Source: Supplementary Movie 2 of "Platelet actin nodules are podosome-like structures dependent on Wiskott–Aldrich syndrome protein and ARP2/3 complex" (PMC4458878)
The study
The authors use super-resolution, electron and live-cell microscopy to examine actin nodules, small F-actin-rich structures seen in platelets during early spreading, and ask how they are organised and regulated.

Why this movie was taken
It records the same live platelet in two illumination modes. The platelet is from a Lifeact-GFP mouse (Lifeact-GFP labels F-actin) and is settling on a fibrinogen-coated glass-bottomed dish; no drug treatment is stated. Left panel: TIRF, which excites only a thin layer next to the glass (penetration depth 100 nm). Right panel: widefield epifluorescence (EPI), which is not restricted to that layer. Both side panels appear in grey; the middle panel appears to be their overlay, TIRF green and EPI magenta. Laser power and detector gain were kept constant, with rapid switching between modes. The white box marks the region of one actin nodule chosen for measurement. Images every 2 s; printed clock (min:s) 00:00 to 01:30. Scale bar 5 µm.

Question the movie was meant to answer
How does the F-actin signal in the boxed region behave over time in TIRF compared with epifluorescence?

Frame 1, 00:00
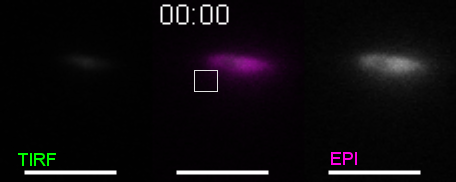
A platelet is a small, anucleate cell fragment that circulates as a disc, held in shape by a marginal microtubule coil and a spectrin-actin membrane skeleton. From other work, integrin αIIbβ3 binding to fibrinogen signals through Src-family kinases and Syk to Rho-family GTPases and the Arp2/3 complex. Actin then polymerises, filopodia and lamellipodia extend, and the platelet flattens; compact F-actin nodules appear early in this sequence. The experiment asks where and when one nodule's actin appears: a structure at the basal membrane should show strongly in TIRF, whereas epifluorescence also collects actin from the cell body above.

Here the platelet has barely engaged the surface. Its Lifeact-GFP profile is a compact ellipse, roughly 4 by 1 µm, probably a still-discoid platelet resting on its edge, with no filopodia or lamellipodia visible. Epifluorescence shows signal throughout the body, while TIRF detects only a faint streak beneath it, so little labelled actin lies within about 100 nm of the glass. Some of this diffuse signal may be Lifeact not bound to filaments. The boxed region lies just outside the body and is essentially empty in both modes: the platelet has not yet spread there, and no nodule exists.

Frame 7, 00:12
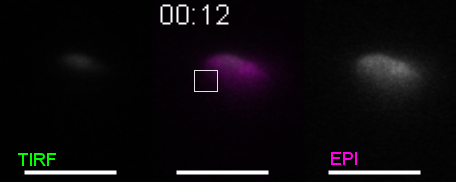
The platelet is probably tipping from its edge toward its broad face, pivoting about its existing contact with the fibrinogen. Over these 12 s its narrow epifluorescence profile gradually widens toward the side where the box lies, from about 1.0 to 1.3 µm at half maximum. The new flank is diffuse, as expected if that part of the body still hangs above the focal plane, and the peak epifluorescence falls by about a fifth as the same label spreads over a larger projected area. Early rounding or swelling on activation could also widen the profile, but would not by itself explain why the widening is so one-sided.

The TIRF patch stays about 1.5 µm long but its peak brightens by roughly 40%, beneath one end of the body, along the edge opposite the hazy flank. Membrane and cortical actin there have probably come closer to the glass as integrin αIIbβ3 bonds form; a modest rise need not mean new polymerisation. No filopodia, lamellipodia or nodules are visible, and the box has no distinct actin structure in either mode.

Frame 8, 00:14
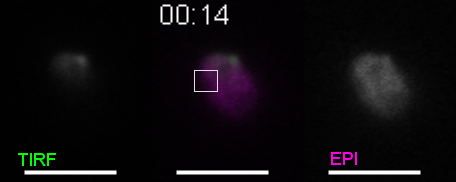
The platelet topples toward its broad face and swings about its attached end. Within 2 s its epifluorescence profile goes from a narrow ellipse to an oval roughly 4 by 2.5-3 µm, and its long axis turns by about 40°. The far margin moves by about 1.3 µm, probably too fast for actin-driven lamellipodial spreading. Epifluorescence also becomes more even and dimmer at its peak, as expected if the same label is now viewed through a thinner body, so reorientation of an existing disc fits better than new actin assembly.

The end that was already attached stays put and probably acts as the hinge. TIRF is strongest there, with a small brighter focus at its edge, exactly where the earlier contact streak was brightest. TIRF signal fades along the rest of the body, which therefore still sits mostly above the 100 nm layer. The focus has no matching epifluorescence peak, so it probably marks especially close membrane contact, though early local F-actin assembly is possible. The platelet margin now overlaps the box, but no nodule is visible there in either mode.

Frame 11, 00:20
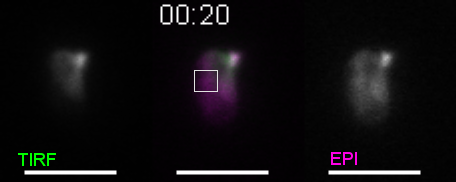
The platelet is now assembling actin at its attached end, forming a small knob or short protrusion that is perhaps the base of a first filopodium. The edge focus brightens first in TIRF, doubling by 00:16, when epifluorescence shows a bump only about as bright as the body. By 00:18 it is clearly the brightest epifluorescence feature. TIRF then levels off while epifluorescence keeps rising to 00:20. Closer membrane contact alone should not raise epifluorescence this way, so local F-actin accumulation, probably driven by integrin signalling, now fits better than close contact alone. Its outer side becomes relatively stronger in epifluorescence, suggesting that some of the new actin lies above the TIRF layer.

The body keeps swinging about this anchor, its long axis turning by a further 40° or so, with little change in its width of about 2.5 µm. The area with TIRF signal nearly doubles, extending along the flank below the focus. This indicates a growing contact, while the far end remains raised. The box now contains diffuse epifluorescence but little TIRF signal and no distinct nodule.

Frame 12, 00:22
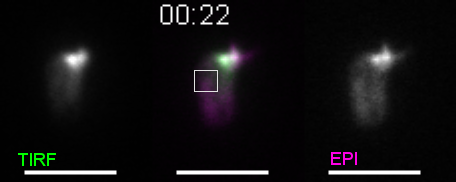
The platelet has assembled much more actin at its anchored end and pushed out its first filopodia. The single knob is now a larger, brighter two-part cluster, and two thin spikes leave its outer side, the longer reaching about 1 µm. This supports the filopodial-base reading. The rate cannot be trusted, because the change is far larger than in the following intervals and a companion movie of the study jumps at this same clock second every minute, which suggests a recording pause the clock does not show.

The spikes show in epifluorescence but hardly in TIRF, so they probably project above the 100 nm layer, not yet stuck to fibrinogen. The inner part of the cluster is the strongest TIRF feature and is also bright in epifluorescence, which fits new F-actin against the basal membrane. It could be an early nodule or simply the actin rooting the filopodia.

Faint TIRF signal now reaches farther along the body, so more of its underside is probably nearing the glass. The box still lacks a distinct nodule.

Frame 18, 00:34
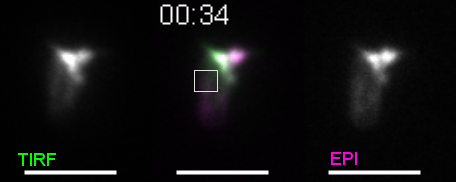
The platelet is now building F-actin along its contact with the fibrinogen, so its anchor is changing from a cluster into a branching adhesion. The inner part grows and, from about 00:30, sends out two tapered arms, each reaching roughly 1 µm by 00:34. The arm along the platelet's end margin is much stronger in TIRF than in epifluorescence, so it probably lies flat on the glass. The arm along the flank away from the box appears in both modes. They could be adherent filopodia or actin ridges at the edge of the spreading contact.

The two earlier spikes shorten by 00:26, probably retracting or swinging out of focus, while their base condenses into a knob relatively stronger in epifluorescence, still partly above the TIRF layer.

The body's diffuse epifluorescence fades while the anchor stays bright. Label may be redistributing into new filaments, though bleaching or tilting could contribute. The box still contains no nodule.

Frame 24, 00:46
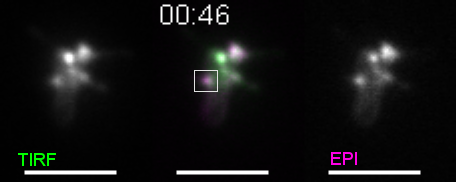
The platelet is now nucleating a new actin nodule in the box, separate from the original anchor. A faint focus appears there at 00:40 in both modes, then brightens and sharpens nearly in place by 00:46, which fits local assembly, probably Arp2/3-driven, better than a preformed structure drifting into view. Relative to the inner anchor, it is stronger in epifluorescence than in TIRF, so much of its actin probably sits above the 100 nm layer, under membrane not yet pressed to the glass.

The anchor meanwhile resolves into discrete foci, including one on the opposite flank, suggesting actin is condensing into several nodules. The outer knob gains TIRF signal, so it is probably settling onto the fibrinogen. Fine filopodia radiate from these foci, the longest now over 2 µm. They show better in TIRF, so unlike the first spikes they run close to the glass.

The trailing body narrows and dims further, consistent with label moving into filaments, though bleaching or tilting remains possible.

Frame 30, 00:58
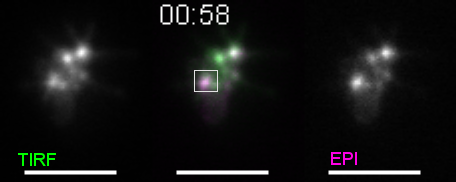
The platelet is still adding F-actin to the boxed nodule, which has become one of its brightest actin structures in epifluorescence. The nodule grows nearly in place, in two phases. Between 00:50 and 00:52 the box brightens abruptly in both modes, more in TIRF, so the membrane there probably comes closer to the glass as actin is added. From 00:54 to 00:58 the nodule's epifluorescence rises by about a fifth while its TIRF peak hardly changes, so much of the later actin probably lies above the 100 nm layer. Closer membrane contact alone would mainly raise TIRF, so it cannot explain this later phase. A second, weaker focus appears beside the nodule at 00:52, mainly in TIRF, and blurs into its flank by 00:58.

Also at 00:52, the outer knob's epifluorescence falls and its TIRF rises until the two modes roughly match. It is probably settling onto the fibrinogen while losing or redistributing some actin. At the same time, several fine filopodia appear around it, mainly in TIRF, and a faint one extends outward from the boxed nodule. Diffuse TIRF signal fills in between the anchor and box, suggesting a broadening basal contact. The inner anchor dims slightly in both modes by 00:58, possibly through actin turnover.

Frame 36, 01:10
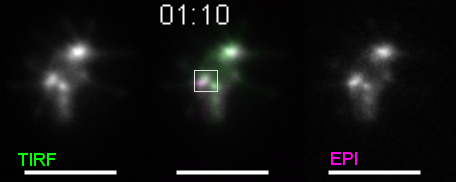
The boxed nodule is now passing from net growth to remodelling. Its epifluorescence stays near its peak from about 01:00 to 01:06, then falls by about a sixth by 01:10 as the nodule elongates. Its TIRF signal keeps rising to 01:06-01:08 and has only just begun to fall, and its TIRF peak shifts inward, about 0.2 µm from the epifluorescence peak. The nodule is probably losing or redistributing actin above the 100 nm layer while its base settles onto the fibrinogen. Settling alone should not lower epifluorescence this much, and bleaching would not spare the neighbouring body. The weaker, TIRF-rich focus beside it, which had almost merged into its flank, sharpens from about 01:06 and nearly matches the nodule in TIRF by 01:10. It is perhaps a separate nodule, or actin moved from the first.

From about 01:04 the trailing body gains a narrow streak with small foci. TIRF rises more, but epifluorescence rises too, so its underside is probably coming down onto the glass while F-actin gathers along it.

At the original anchor, the inner focus fades and the outer knob broadens toward it until they are one oval cluster by 01:08. Fusion, or disassembly of one beside growth of the other, could explain this.

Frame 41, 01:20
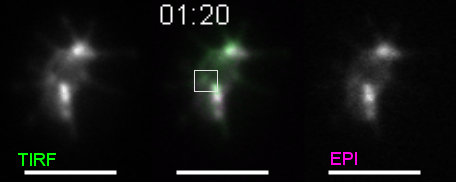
The platelet is now dismantling the boxed nodule, about 40 s after it first appeared. Its epifluorescence-rich side fades first, to less than half its height above the surrounding haze by 01:14. TIRF reaches half a few seconds later, and a weaker TIRF-rich residue is almost gone by 01:20. This fits the upper actin going before the basal part, but the two sides lie about 0.2 µm apart, so two neighbouring patches fading in turn is possible. The nodule fades nearly in place and in both modes, so F-actin disassembly, perhaps through cofilin severing, fits better than lifting off the glass. Bleaching cannot explain it, because actin right beside it brightens.

That neighbouring focus joins the nearer part of the trailing body's streak of small foci, which by 01:18-01:20 condenses into a bright rod about 1 µm long, strong in both modes. A fainter focus remains at the streak's far end. Freed actin monomers may feed the rod, though bundling or contraction of existing filaments is possible.

Between anchor and box, diffuse signal, mainly TIRF, fills a broader area with a curved margin, probably a thin spreading sheet. The anchor dims somewhat but persists, with filopodia still radiating from it.

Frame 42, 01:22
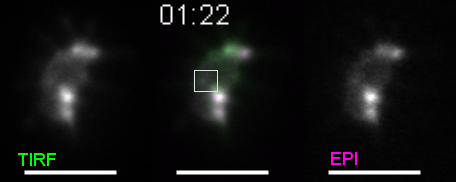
The platelet has shifted F-actin among its existing foci and changed its outline. The end of the rod nearest the box, which was rich in TIRF signal, is lost. The rod's other end, already a focus in the streak, becomes compact and bright, and the fainter focus at the streak's far end gains strongly in both modes. Both stay nearly in place, so local assembly beside local disassembly fits, though contraction of the rod could contribute. As at 00:22, the change is several times that of neighbouring intervals, so a recording pause probably hides the steps between and these events need not have been rapid.

The anchor loses its single TIRF peak and becomes a short bar, with a TIRF-rich inner part and an epifluorescence-richer outer end nearly 1 µm away. The inner actin may have disassembled or lifted slightly, while actin gathered at the outer end. With the intermediate steps missing, the bar cannot show whether the earlier oval cluster was one structure or two. The filopodia around it look fainter.

In the box, the last TIRF-rich residue has faded to a faint haze in both modes, consistent with complete nodule disassembly. The thin region between anchor and rod remains, so the platelet still holds its contact there.

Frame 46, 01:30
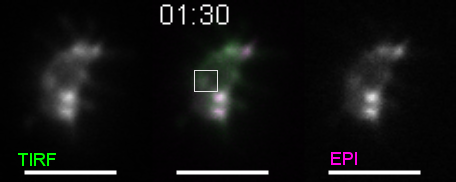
The platelet is now evening out its F-actin between the two nodule-like foci that remain of the former streak. The focus nearer the box dims in both modes while its weaker neighbour sharpens and gains, mostly by 01:26. The neighbour goes from about two-thirds of the nearer focus's brightness to about four-fifths by 01:28. Both hold position, so local disassembly beside local assembly fits better than contraction of the two into one mass, though actin could also pass between them.

At the anchor, the TIRF-rich inner part keeps fading. The outer end sends out a short pointed tip by 01:28-01:30, stronger in epifluorescence, probably a new protrusion angled above the 100 nm layer.

In the box, a very faint, broad focus returns by 01:28-01:30, clearer in TIRF but also present in epifluorescence. It might be renewed assembly, but is far weaker than the earlier nodule. That nodule rose and fell in both modes over about 40 s, with differences in timing, so it assembled and disassembled rather than simply moving through the TIRF layer.

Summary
Integrin αIIbβ3 binding to fibrinogen is known from other work to signal to actin assembly through Src-family kinases, Rho GTPases and Arp2/3, and platelet nodules depend on WASp and Arp2/3 [PMC5274539]. None of these was imaged here. The platelet began as a narrow profile with little TIRF signal, probably an edge-on disc. At 00:14 it toppled toward its broad face, and it went on swinging about its attached end to about 00:20. It first built F-actin at that end (00:16-00:22), sending out short filopodia that probably projected above the glass. By 00:34-00:46 this anchor had become several foci with filopodia running close to the surface.

The boxed nodule appeared at 00:40, grew until about 01:00, was remodelled to 01:10 and was nearly gone by 01:20. Beside it, a weaker TIRF-rich focus appeared at 00:52 and later joined a streak of actin along the trailing body. From about 01:04 this streak gained signal in both modes; part of it condensed into a rod (01:18-01:20), and two foci remained from 01:22. A thin sheet probably spread between the anchor and these foci. Actin was thus repeatedly assembled and dismantled at different sites while the platelet kept its contact. The jumps at 00:22 and 01:22 probably hide recording pauses, since a companion movie jumps at the same second of each minute, so rates across them are unsafe.

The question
The movie answers this clearly for this one nodule. Its F-actin signal rose and fell in both modes, shifting by only about 0.3 µm. Earlier, the box held mostly diffuse epifluorescence from the overlying body (00:20). A focus appeared in both modes at 00:40, was distinct at 00:46, and brightened further by 00:58. Epifluorescence peaked at about 01:00-01:06 and TIRF at 01:06-01:08. Epifluorescence had fallen halfway to the surrounding haze by about 01:13 and TIRF by about 01:16, and both were nearly gone by 01:20. Lift-off from the glass should have spared epifluorescence, so local assembly and disassembly fits better. The nodule's life lies between the two probable pauses, so its duration of about 40 s is not affected by them. A very faint, broad focus returned by 01:28-01:30. The offset of a few seconds is less certain than the shared rise and fall: there is one nodule, a neighbouring focus enters the box, and the epifluorescence display just saturates at the peak.

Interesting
1. The nodule's actin may turn over from the top down. Its epifluorescence fell a few seconds before its TIRF signal, so basal filaments may be stabilised by adhesion. Confidence is low, because settling could contribute and the two peaks lay about 0.2 µm apart sideways, so two neighbouring patches may have faded in turn. Fast 3D or multi-angle TIRF imaging with labelled integrin or vinculin would test this.

2. Nodules may compete for actin. The rod brightened as the boxed nodule faded, and the two later foci changed modestly in opposite directions. Confidence is low, because coincidence is possible. Photoactivating actin in one nodule would show whether it reaches the next, and correlations across many platelets would test competition.

3. The first firm contact may set where actin assembly begins. The earliest focus arose where the first TIRF contact had been brightest, at the end that stayed put during toppling, and filopodia later radiated from it. I am fairly confident of the order, but not of the cause. Micropatterned fibrinogen with calcium or integrin-activation reporters would test whether adhesion directs assembly.

